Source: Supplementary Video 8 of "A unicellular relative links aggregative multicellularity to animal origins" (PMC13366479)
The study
M. vibrans is a marine, free-living, bacteria-eating filasterean, a close unicellular relative of animals. The authors grow it with different bacteria, film the cultures, and test whether and under what conditions its cells show multicellular behaviour.

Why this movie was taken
Most of the work uses one isolate (strain Tong); this movie shows a second environmental isolate, strain L27 (DSM 114853), in monoxenic culture, that is, with a single bacterial species, Thalassospira lucentensis Mv1. A companion movie shows L27 with its own mixed bacteria. Single panel, greyscale transmitted light, no fluorescent marker described. By the general methods, cells (5.0 × 10^5 per ml, 200 µl) were put in fresh 5% seawater complete medium in an ultra-low-attachment 96-well plate and imaged with a ×4 objective. The printed clock runs from 0 to 72 h; 37 frames, so about 2 h apart if evenly spaced (the general methods say every 3 h). Scale bar 1000 µm.

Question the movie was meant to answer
How does the arrangement of L27 cells in the well change, if at all, over 72 h with this one bacterium, and when?

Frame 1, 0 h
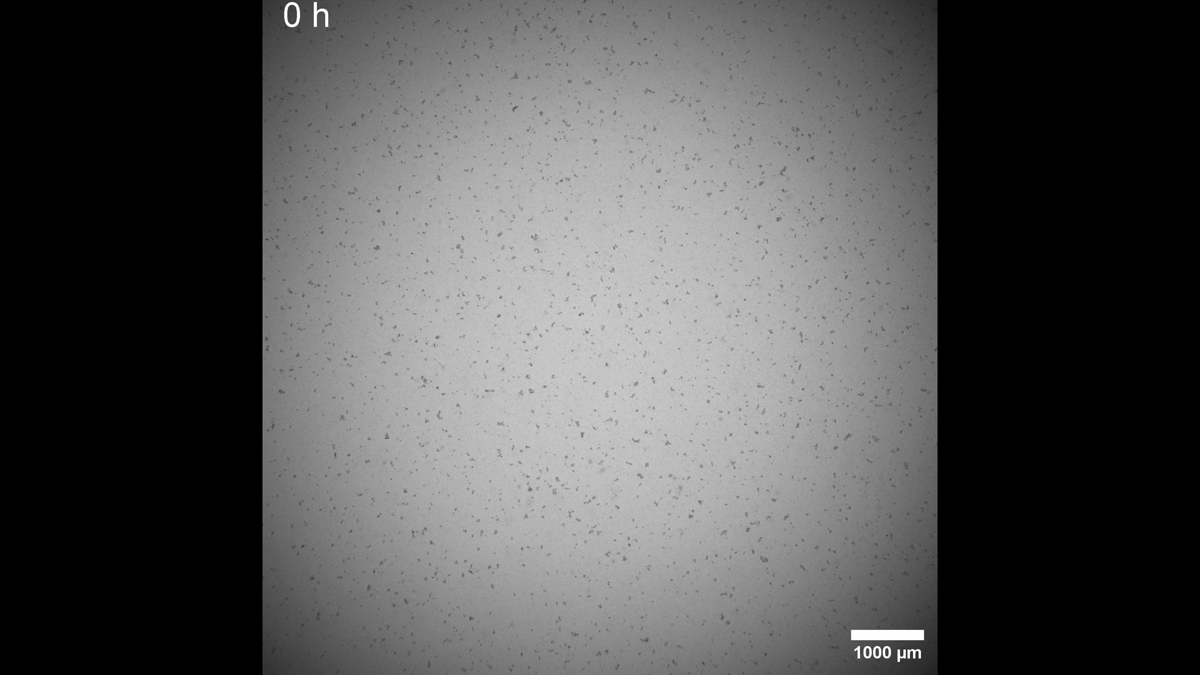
Ministeria vibrans is a small bacteria-eating filasterean. From other work, its cell is a sphere of only a few micrometres bearing radiating microvillus-like arms that hold prey for phagocytosis, and it can tether to surfaces by a stalk-like flagellum. Here strain L27 has one prey, the marine bacterium Thalassospira lucentensis, which is both food and a possible source of cues. The ultra-low-attachment plastic discourages anchoring, so cells can more readily stick to each other than to the well. The movie asks whether they stay dispersed or gather over 72 h. Growing clumps could come from cells joining, from daughters that fail to separate, or from both; the related Capsaspora aggregates by cells coming together.

At 0 h the culture is dispersed: specks lie throughout the field with no large mass or empty zone. Many are irregular or form short groups, and by the scale bar they span tens of micrometres, too large for one cell. They are therefore probably small clumps, perhaps left from the parent culture or formed during settling, possibly with bacteria. This is an inference, because the printed scale makes the field wider than a standard 96-well, and ×4 optics resolve neither individual cells nor bacteria.

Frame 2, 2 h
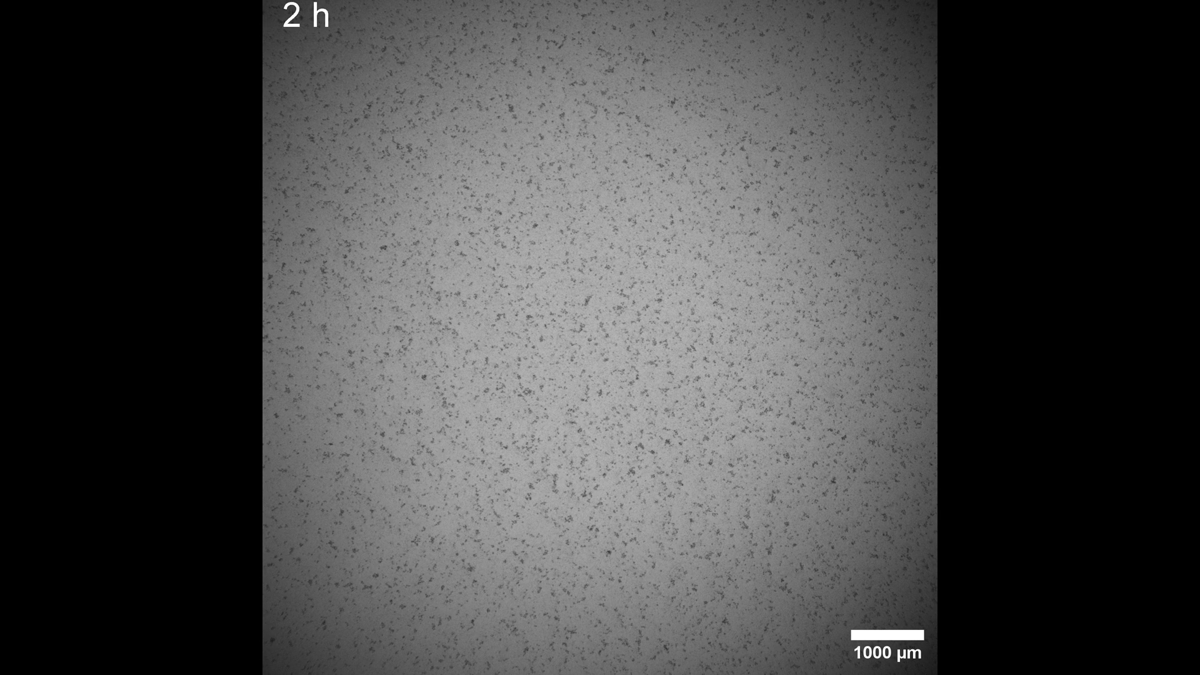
The L27 cells are probably still settling out of suspension, so the population near the bottom of the well has become much denser without yet gathering into large masses. Specks are roughly two to three times more numerous at 2 h than at 0 h, they have increased across the whole field, and their typical size has barely changed. Division is unlikely to explain such a rise in 2 h. Micrometre-sized cells sink about a millimetre or two per hour, and small clumps sink faster, so arrival from the few millimetres of medium above fits the timing; a focus shift could add to it. The 0 h frame therefore probably showed only the part of the population already down.

Most specks remain small and irregular, and some now lie in short chains or loose groups. This could be early cell–cell sticking, but crowding alone would also put neighbours in contact. Settling nonetheless brings cells close enough for their arms to meet, which would favour adhesion.

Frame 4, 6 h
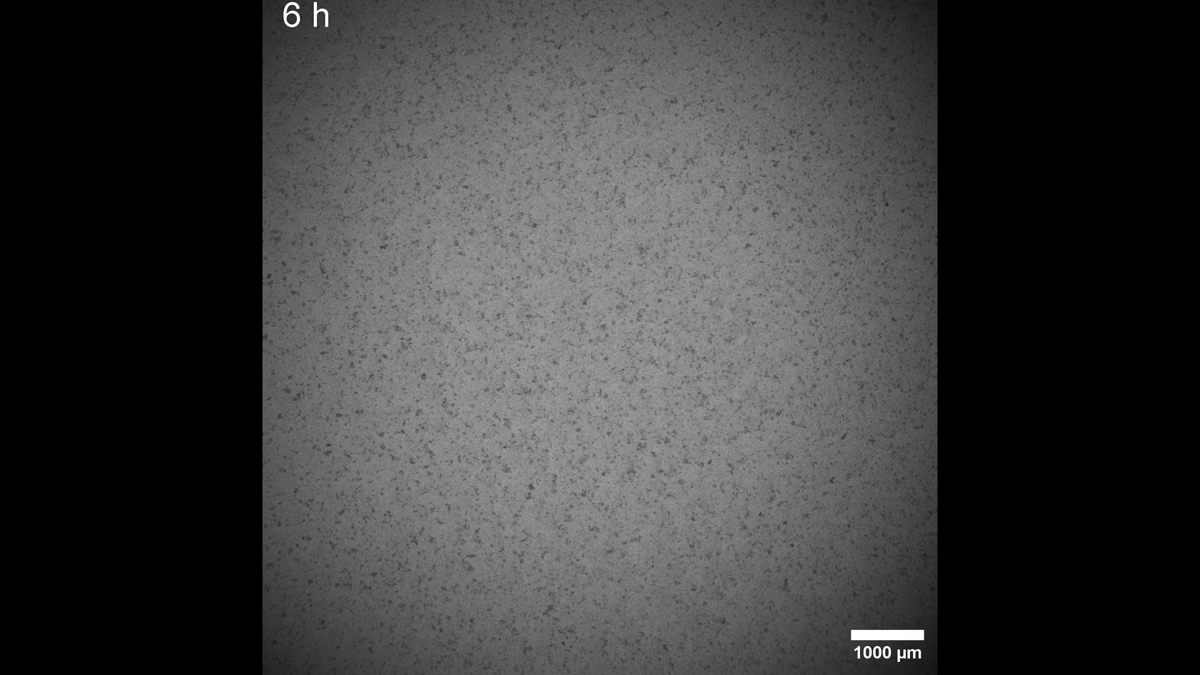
The L27 population stays spread out from 2 to 6 h, with its spaces filling in rather than its clumps growing. Several of the darker clumps keep their places, so they probably rest on the bottom without migrating or being swept together. No clump clearly enlarges, and no cleared zones open around them, as would be expected if cells were being drawn in from a distance.

Finer material appears between the clumps by 4 h, and by 6 h the field is grainier and dimmer, with the clumps standing out less. The slowest-sinking single cells may still be arriving, since the full depth of medium should take them several hours. Thalassospira is probably also multiplying in the fresh medium and clouding it, which would give the cells more prey. Neither is resolved at ×4, and illumination or focus drift could contribute. Contact between neighbours alone has therefore not yet produced visible large-scale aggregation.

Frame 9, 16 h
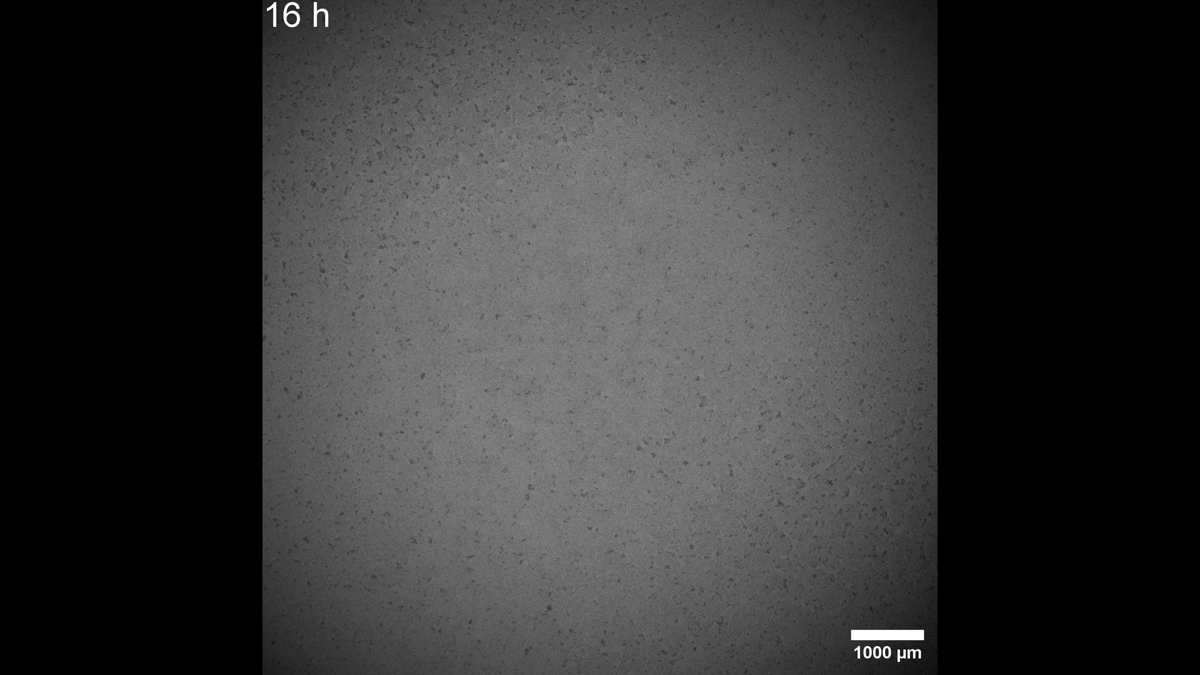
The L27 population passes through a quiet phase and then starts to change locally. From 6 to 14 h, the small clumps fade into an even, dimmer background while many persisting ones keep their places. Their loss of contrast is gradual and field-wide, so they are not migrating away. Thalassospira growth probably clouds the medium, and spreading or loosening clumps could also fill the gaps between cells; slow focus drift remains possible.

By 16 h, denser fields of distinct small clumps appear in two zones on opposite sides of the well, with little sign of them at 14 h. The centre had already faded, so its cells need not have moved outward. Within these zones, neighbouring cells are probably drawing together over short distances, perhaps where local density or bacterial products first cross a threshold. This may be the first sign of aggregation, but the clumps are still tiny, and uneven focus could sharpen pre-existing ones. Whether they grow and stay will decide.

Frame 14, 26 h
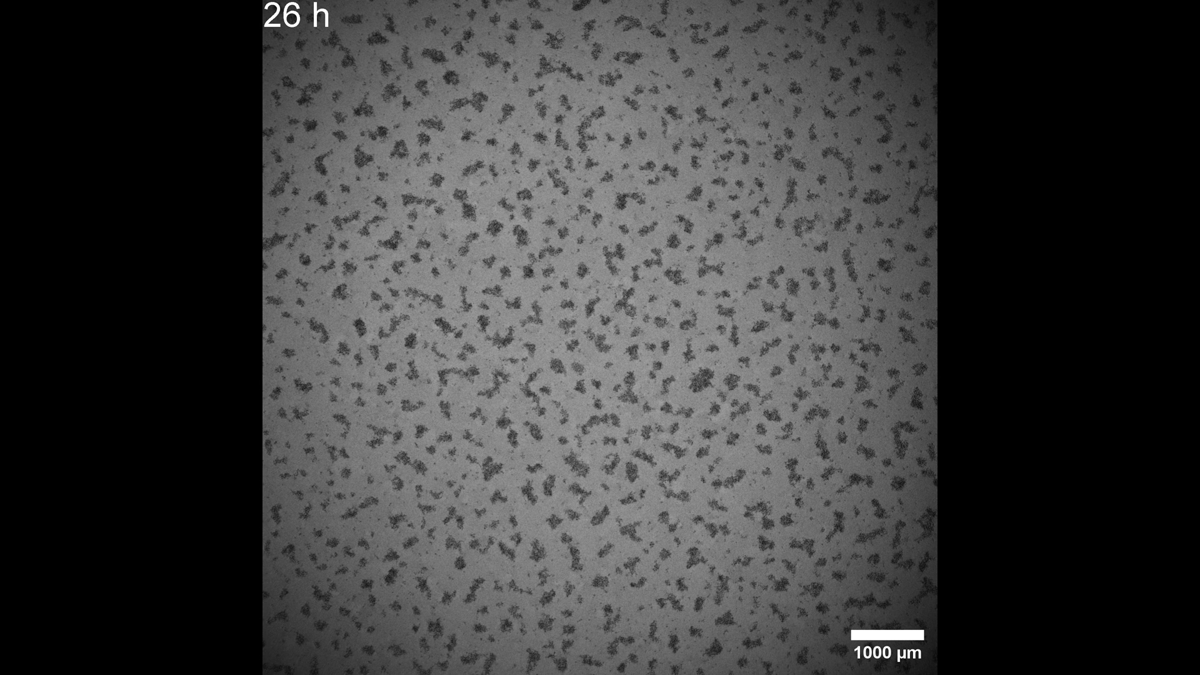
The L27 cells are now aggregating across the whole well. By 18 h small clumps fill the centre as well as the two early zones. They darken into view until about 20 h, then fall by about a third in number by 26 h as they become larger and darker. This supports reading the 16 h zones as the start of aggregation, since a focus shift alone would not produce sustained coarsening.

Falling clump number with emptying gaps points mainly to existing cells and clumps joining; in the related strain Tong, clumps still form when division is blocked with aphidicolin. Division may nonetheless add cells, because the total darkness held in clumps about doubles. Neighbours probably adhere through their arms and pull or drift together on the low-attachment plastic. Clumps stay spread throughout rather than converging on one centre, so capture looks local. Many are lobed or elongated, as if joined clumps have not rounded up, suggesting little compaction so far.

The gaps also brighten, so the earlier haze was probably partly dispersed L27 cells, not just bacteria; grazing could contribute. The trigger, perhaps cell density, prey depletion or a bacterial product, cannot be identified here.

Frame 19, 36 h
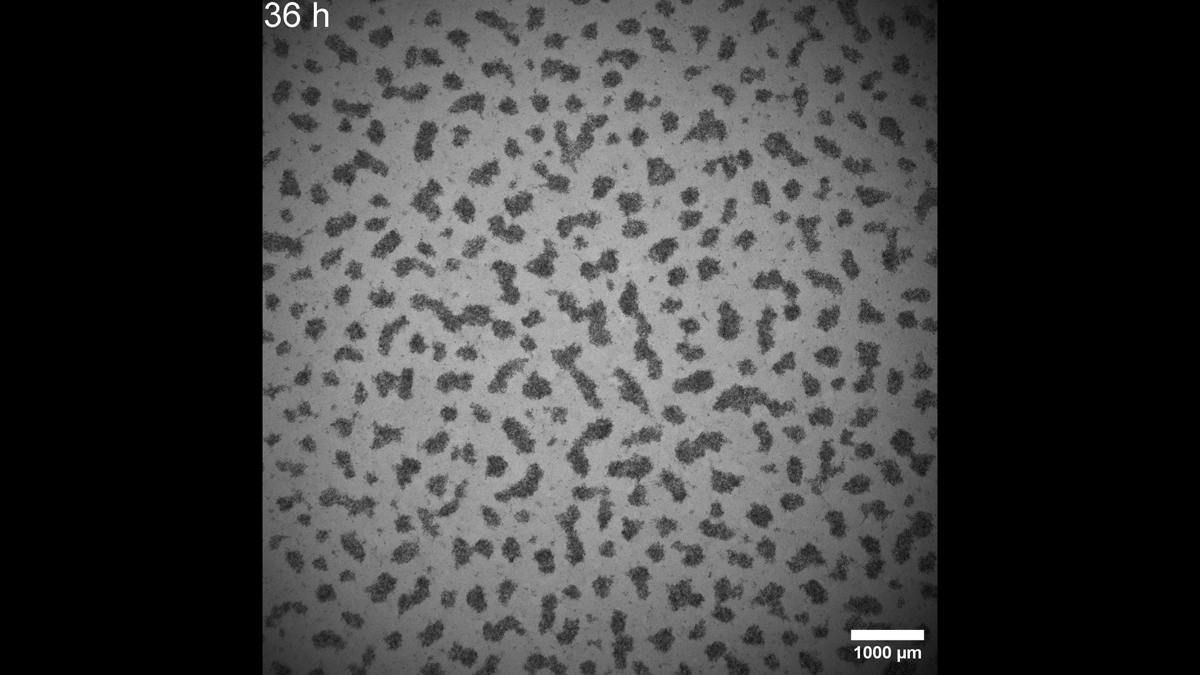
The L27 aggregates are now fusing with their neighbours and growing individually at the same time. Between 26 and 36 h their number falls by roughly half, while the survivors become broader and often elongated. Many small clumps join between 26 and 32 h, after which most large aggregates can be followed in place and mergers become rarer. This fits contact-driven capture: each merger widens the gaps, so later encounters are fewer.

Fusion alone would only redistribute cells, yet the aggregates' total area rises by about 40% or more, and those that meet no neighbour also enlarge, by about half or more. They darken too, so they are not simply spreading thinner. Division on the bacterial prey is the likely main source, with recruitment of scattered cells adding to it. In the related strain Tong, aggregates enlarge strongly in the same way but barely do so when aphidicolin blocks division.

Fused aggregates keep bent or chain-like shapes for hours, although their outlines become fuller and smoother. Cells therefore probably adhere and rearrange locally, but cohesion rounds the whole mass only slowly. Larger aggregates are only slightly darker than small ones, so they are probably layers of similar thickness rather than balls.

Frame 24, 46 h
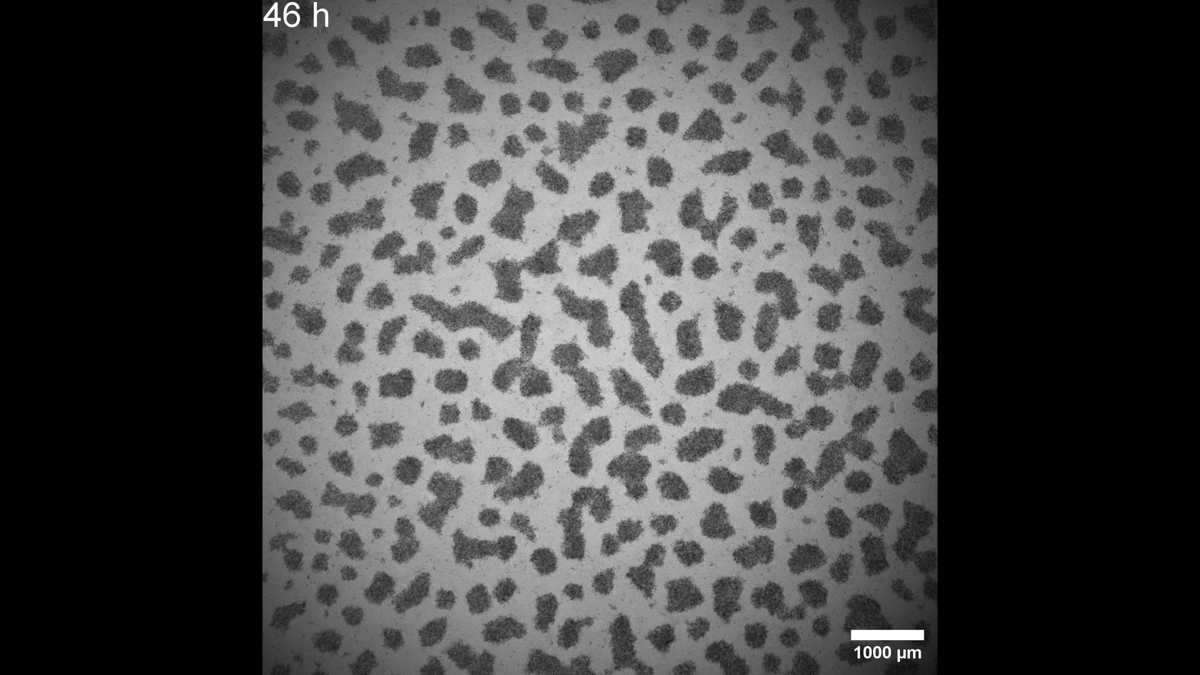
The L27 aggregates keep fusing, more slowly, while each also goes on growing. From 36 to 46 h their number falls by about a quarter, and those that touch no neighbour still enlarge by about 30% in area; nearly all of these isolated aggregates do so. They darken slightly meanwhile, so spreading into a thinner layer does not explain it. Coarsening therefore comes from growth as well as fusion, probably from division on the remaining bacteria, with capture of stragglers as a smaller source: loose specks between aggregates thin by about half.

Cells also rearrange within masses that have already joined. Beaded chains near the centre become smoother, more even bands, and a V-shaped aggregate nearer the edge fills its notch. This is how a cohesive but mobile cell mass behaves: cells exchange contacts and fill concave edges. Bands over a millimetre long persist, so full rounding remains slow.

New mergers begin where edges almost touch, as growing margins would bring about. Left of centre, two aggregates meet through a narrow bridge at about 42 h, which has thickened by 46 h. Most aggregates hold position, arguing against fast migration or sweeping by currents.

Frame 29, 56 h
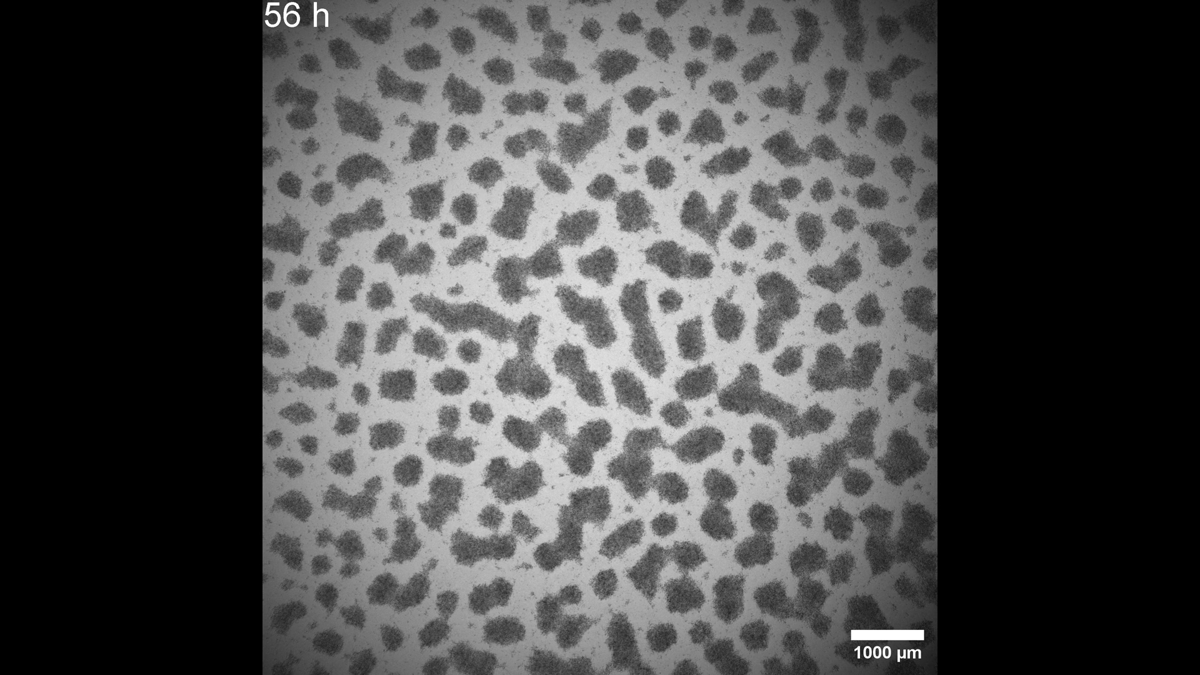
The L27 aggregates are still fusing and growing between 46 and 56 h, but both have slowed. Their number falls by about a fifth, and aggregates that touch no neighbour enlarge by about 14% in area, half the gain of the previous ten hours. The most likely reading is division tailing off as prey runs down, though their slightly softer edges and lower darkness mean some flattening or focus drift may contribute.

Neighbours join at their nearest edges while their far sides mostly stay put. Right of centre, a hooked aggregate and the bar below it connect by about 50 h, and a small clump docks onto a long band, leaving a knob that broadens at its base. Left of centre, a long band joins the upright aggregate beside it by about 52 h. Cells therefore probably bridge gaps by margin growth or spreading, rather than by migration of whole aggregates. A thin strand below centre links two aggregates from about 54 h, though its cells are unresolved.

Junctions mature unequally. At the foot of the upright aggregate, two lobes fill the notch between them into one mass by about 52 h, whereas the pair bridged since 42 h has thickened its neck but keeps a clear waist. No clear dispersal is visible.

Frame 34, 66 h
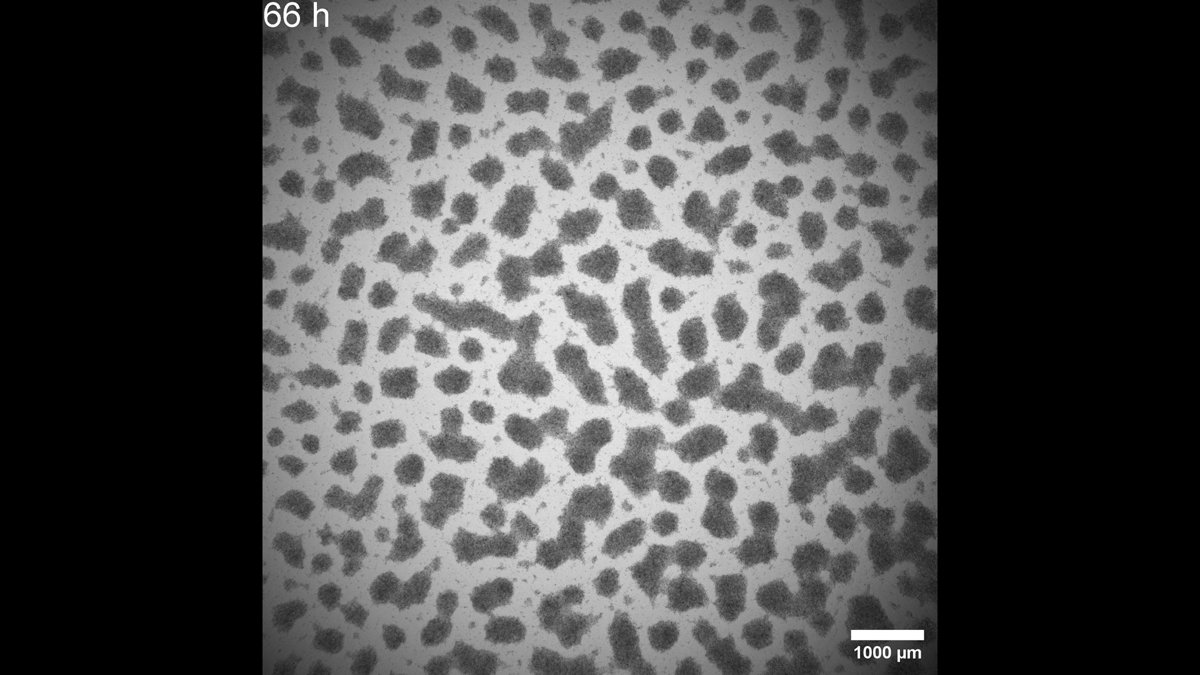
The L27 population reaches a plateau: from 56 to 66 h its aggregates stop enlarging and nearly stop fusing. Isolated ones keep the same area to within a few per cent, and total cover hardly changes. Division has therefore probably ceased or is balanced by loss, perhaps because the bacterial prey is exhausted, which is not measured here. Nearly all aggregates keep their places, and the long bands and hooked masses persist without rounding up.

Cells still remodel junctions. Below centre, a two-lobed aggregate partly fills its waist, and a small clump left of it docks onto the mass below by about 62 h. Above centre, a round clump thickens its contact with a larger neighbour. The few new links join edges already close together, so with growth halted fusion probably runs out of gaps that margin cells can span.

Not every bridge matures. The thin strand noted at 54 h is still thin, perhaps because too few cells enter it. Shape may be held by friction with the plastic, weak cohesion or both.

Specks between aggregates become about a third more numerous. The rise is already present at 64 h, when aggregate edges are at their softest, so sharper focus is not the main cause; aggregates may be shedding cells or small clumps, or loose ones may be multiplying.

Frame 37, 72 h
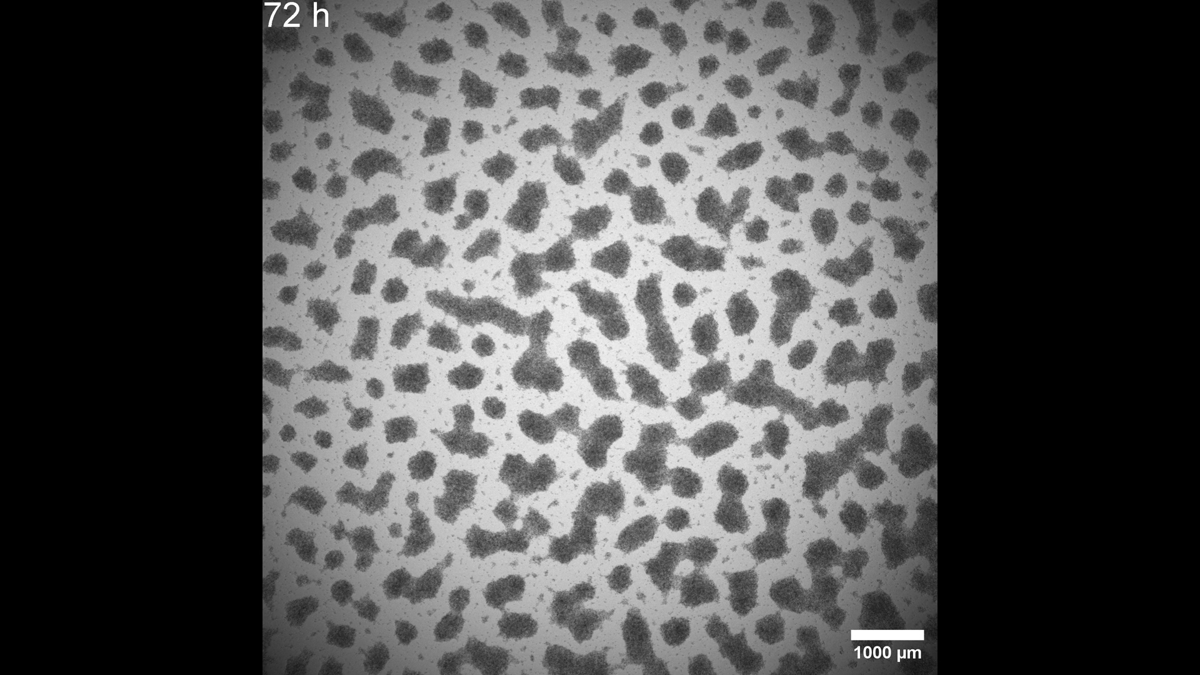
The L27 aggregates end the movie by shrinking slightly in place. From 66 to 72 h nearly all lose a similar 7–9% of their area and become darker, while their centres stay put relative to one another; the common displacement is a shift of the whole view, not migration. Sharper focus alone would not narrow them this evenly, and unchanged spacing rules out a change of magnification. Their total darkness falls only a little, so cells are probably packing more tightly or pulling inward, with some loss possible. Starvation once the prey is gone could produce either, but nothing here reports it.

Fusion has essentially stopped. Right of centre, an oval aggregate shows only a faint link to its neighbour below, which stays joined to the small clump beneath it, and the thin strand below centre remains thin. Margins look more ragged and specks between aggregates are again more numerous, which suggests shedding or stray cells, although the sharper image at this stage exaggerates both.

Over 72 h, L27 with Thalassospira thus moves from dispersed cells through aggregation at about 16–18 h to fusion and growth, a plateau and slight contraction. The aggregates persist as a fixed array; the trigger remains unresolved.

